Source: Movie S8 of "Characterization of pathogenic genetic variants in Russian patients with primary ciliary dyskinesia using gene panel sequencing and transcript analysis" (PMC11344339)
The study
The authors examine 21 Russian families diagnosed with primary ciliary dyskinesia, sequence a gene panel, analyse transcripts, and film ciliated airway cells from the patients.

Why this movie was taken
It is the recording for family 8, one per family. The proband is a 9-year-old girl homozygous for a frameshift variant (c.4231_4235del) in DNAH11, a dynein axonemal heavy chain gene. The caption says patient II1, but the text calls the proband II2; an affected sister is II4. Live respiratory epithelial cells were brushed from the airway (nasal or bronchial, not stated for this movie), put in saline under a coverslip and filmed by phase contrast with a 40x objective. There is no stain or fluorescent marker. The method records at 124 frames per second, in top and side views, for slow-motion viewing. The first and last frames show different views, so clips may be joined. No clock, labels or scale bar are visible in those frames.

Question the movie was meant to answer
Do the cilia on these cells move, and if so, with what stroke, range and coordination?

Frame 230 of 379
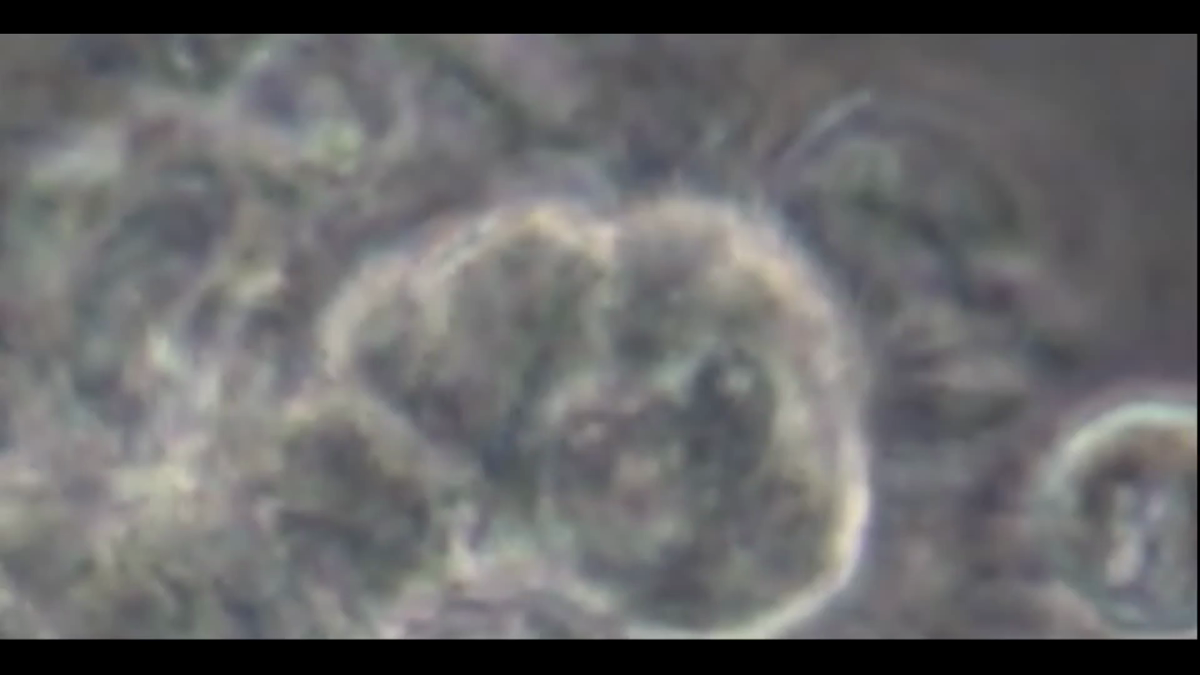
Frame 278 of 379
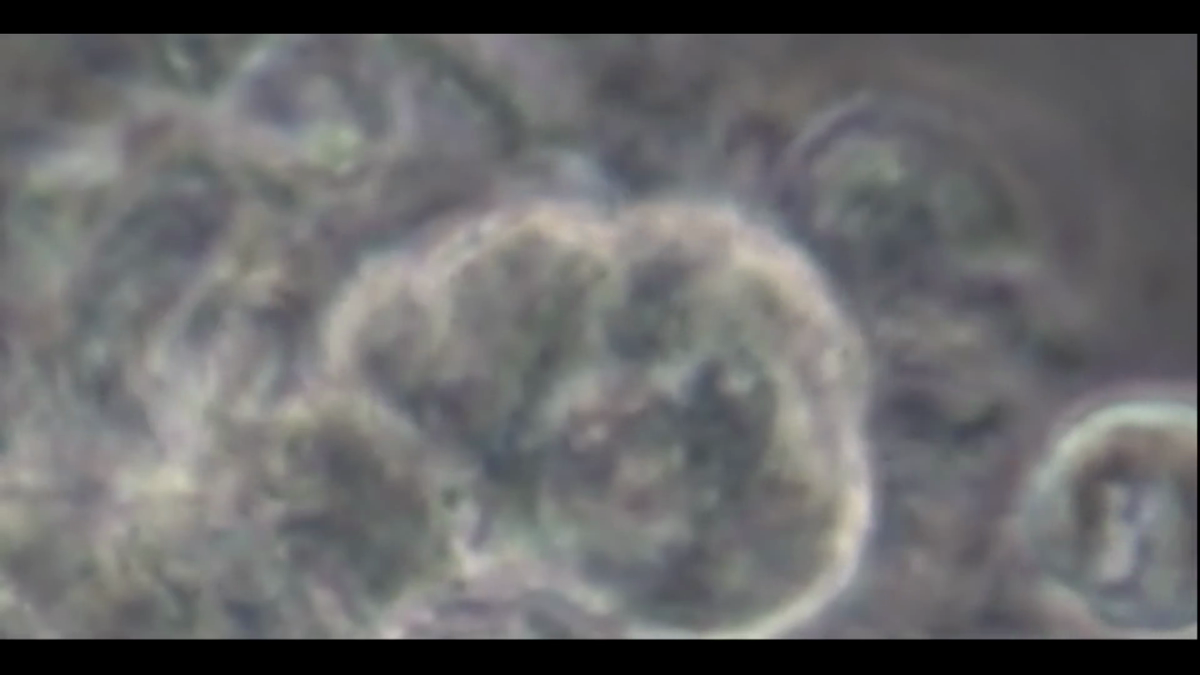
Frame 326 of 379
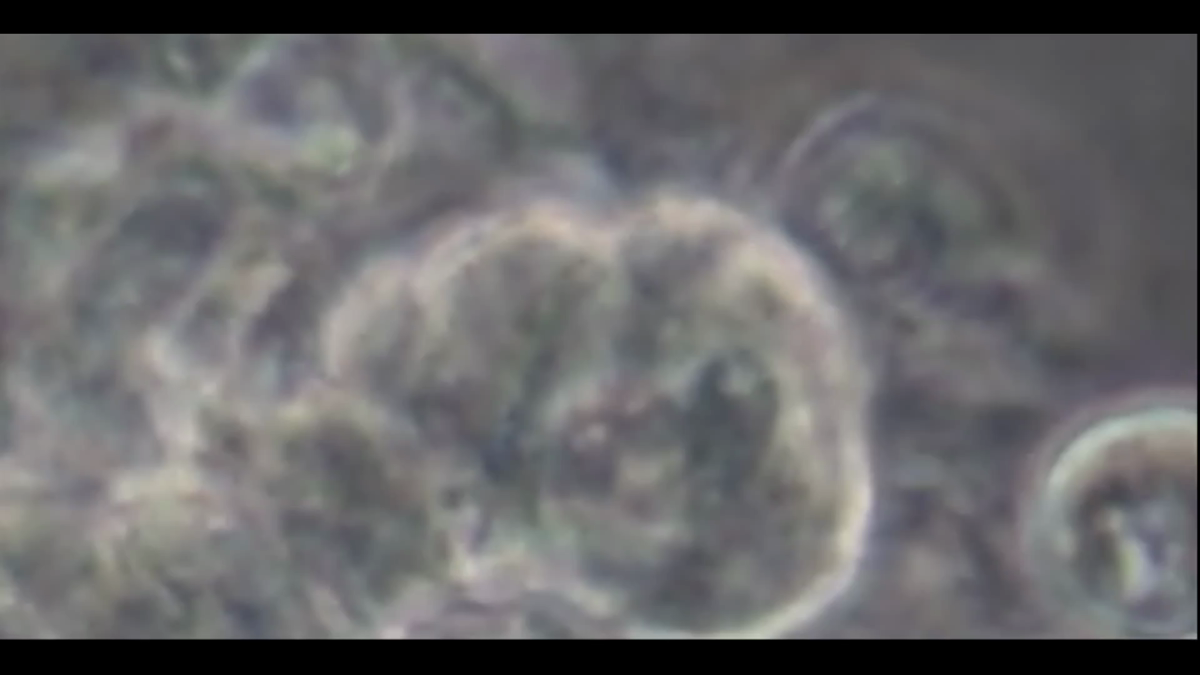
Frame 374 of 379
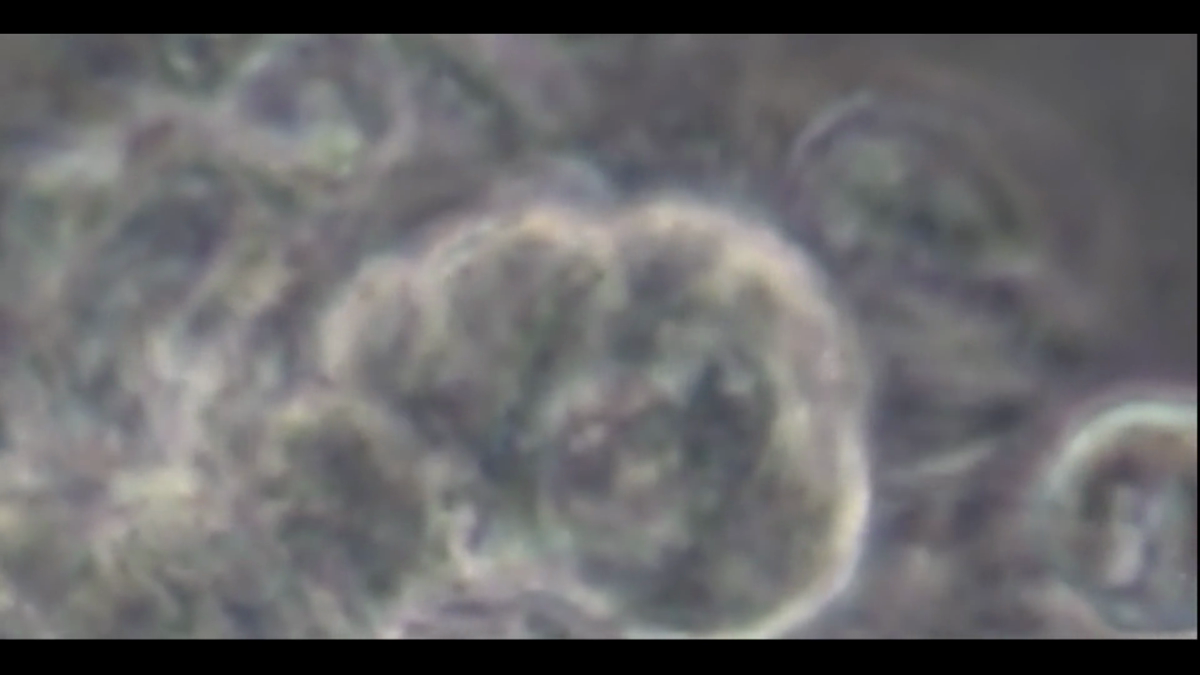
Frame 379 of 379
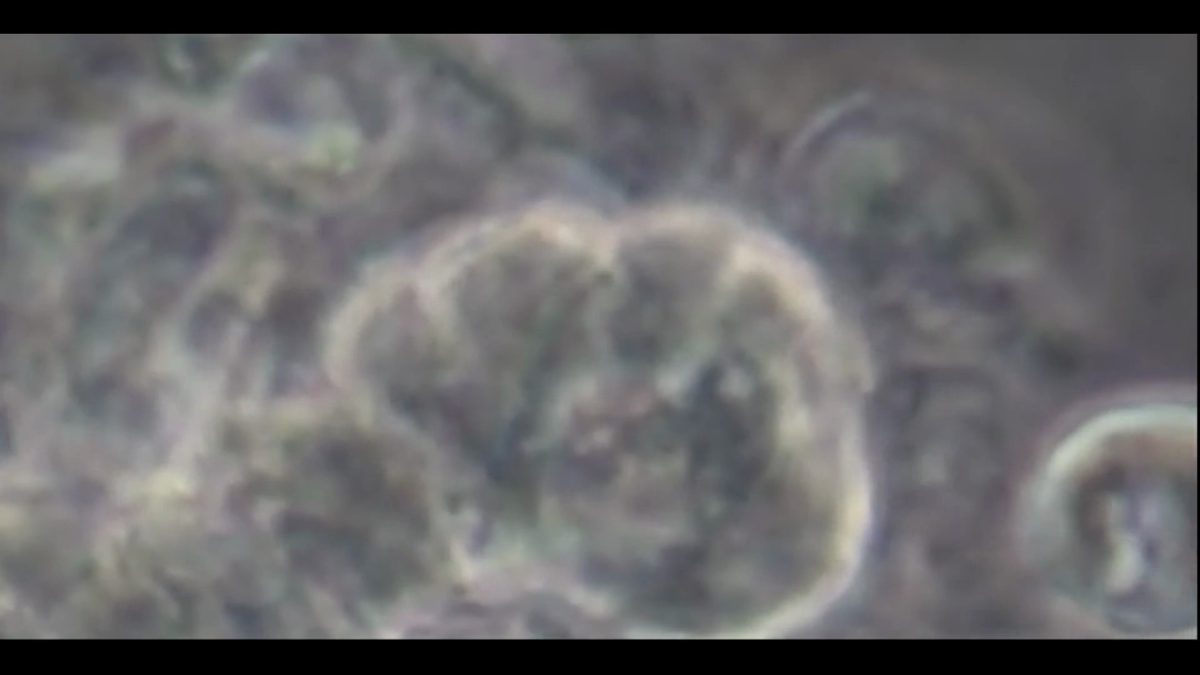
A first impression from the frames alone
Broad, flexible stroke with arching and hooking despite two truncated DNAH11 copies. The shafts reach outward, arch, turn their outer ends down and fold close to the clump's margin, for example in frames 249, 281, 346 and 379. In other DNAH11 patients the cilia are often described as stiff, with a small arc and sometimes abnormally fast, because proximal outer arms lack this motor (established knowledge). A near-normal rate with a strong bend is not what that picture predicts. Inner arms, another proximal outer-arm heavy chain or some residual product might supply the proximal force (inference). The bend may also be mainly distal, because overlapping shafts hide the bases.

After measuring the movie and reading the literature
Some cilia with truncated DNAH11 sweep broadly
On one cell clump from a girl with two truncated copies of the cilia-motor gene DNAH11, cilia sweep widely and arch into hooks in all eight beats inspected, although the paper describes her patient group's moving cilia as stiff; whether the lower shaft itself bends could not be tested.

The tests that would decide the claim could not be run: tracing single cilia to their base, a healthy control, a known temperature, and DNAH11 protein or transcript. What follows concerns one flank of one clump in one clip.

There the observation holds. After the cut at frame 229/230, cilia stick out, arch, turn their outer ends down, fold near the margin and re-extend. An arched or hooked band was seen in 8 of 8 beats inspected, of about 18 in the clip, and it survives averaging by beat phase. In the outer part, 113-128 px from the margin, the band swings 68-74 px against drift of at most 3.7 px. Visible cilia are roughly 120-140 px by eye, so the sweep is wide.

Several measurements go against a stronger claim. Tracking is patchy at 53-98 px and fails below 40 px. The first reader's caveat, that the bend may be mainly distal, therefore stands, and overlapping cilia are not excluded. The clock is uncertain: a larger step every 4-5 frames in all regions suggests dropped frames. The rate is 15 Hz at face value, or 12.4 Hz with one frame lost per jump. Rates also differ across the clump, which fits the paper's word 'chaotic'.

The paper pools its DNAH11 families as predominantly paralysed or hyperkinetic, stiff and with incomplete strokes, and cites this movie. Clip 1, with little ciliary motion, is compatible. The clip 2 flank does not look stiff. Neither of two other DNAH11 movies showed the orderly hooked cycle in the few frames sampled. HYDIN and CFAP300 movies were not tested for shape.

The likeliest account is ordinary: DNAH11 loss leaves patchy, variable residual beating, and remaining motors bend at least the outer shaft. This is inference. #08 has no staining or ultrastructure in the figures viewed. The nearest paper opened, PMC7690114, already reports siblings with one DNAH11 genotype ranging from static to hyperkinetic. A normal-ultrastructure patient whose range and rate improved at room temperature makes temperature a serious rival.

What is left is narrow: this file holds a broad, arching stroke that the pooled description omits. That the lower shaft bends normally despite two truncated copies is neither shown nor excluded; I give it 0.1. The deciding test is to film the same cells at room temperature and 37 C beside healthy cells, trace single cilia from base to tip, and stain for DNAH11.

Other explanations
These can overlap, so the figures do not sum to 1.
1. Overlap or projection: several cilia at different phases, or a tilted stroke, make the arch and hook. About 0.4 as a main cause of the apparent proximal bend. For: bases unresolved, several shafts in view, tracking poor below about 70 px and failing below 40 px. Against: it recurs in 8 of 8 inspected beats as one continuous band and survives phase averaging.
2. Temperature: the defect looks milder when cool. About 0.3 as a contributor. For: PMC3555846, a patient with normal ultrastructure and situs inversus, was hyperfrequent and short-range at 37 C but 12.6-15.2 Hz with better coordination and range at room temperature. The brush was rinsed in 37 C saline; no heated stage is mentioned in the passages read. Against: gene not given there; temperature unknown here.
3. Preserved proximal bending through inner arms, another heavy chain or residual/alternative DNAH11 product. About 0.1. No DNAH11 protein or transcript data seen; the DNAH11-family cell stained for DNAH5 is #07.
4. Sample or label mix-up. About 0.05. For: the caption says II1, but the pedigree shows II1 unaffected and untested, with II2 and II4 affected. Against: every file caption says II1, so a template is simpler.
5. Passive motion from the bobbing round cell. About 0.05. For: it moves at 0.118 cycles/frame, close to the flank's 0.124, and touches the same fluid. Against: crown cilia away from it also have a 0.12 peak.

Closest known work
Nearest: PMC7690114 (opened), Finnish DNAH11 families; with one homozygous genotype, siblings range from stiff, static cilia to hyperkinetic. Same: large variation with DNAH11 variants. Differs: missense and splice variants; no broad flexible stroke in the passages read. Left as new: one field with a broad arching stroke in a homozygous frameshift.
PMC3555846 (opened): normal-ultrastructure PCD with improved range and normal rate at room temperature. Differs: gene not stated, temperature controlled.
PMC4519062 (opened): Dnah11 lrm5 mouse with normal tracheal beat frequency. Differs: mouse, frequency only.
PMC4016480 (opened): 21 patients with biallelic DNAH11; says beat-pattern abnormalities may be very subtle. No waveform.
PMC13703304 (opened): DNAH11 cultures, active area 0.01-0.20%, residual beating. Differs: cultures, no waveform.
PMC7616396 (opened): milder lung function with DNAH11; nothing on waveform.
PMC13275048 and PMC13155666: seen in searches, not opened.

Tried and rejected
Exact frame rate: dropped as an assumption after a region-wide step every 4-5 frames was found. A first fixed period-4 test was inconclusive because the interval drifts. Fits with an incomplete list of jumps did not favour lost frames for the round cell; with the complete list the gain was small. Crest tracking of the lower shaft failed, so no proximal curvature is claimed. SD alone was rejected as a measure of stroke size, since focus, contrast and the bobbing cell change it. A single-cilium curvature map was not possible at this resolution.

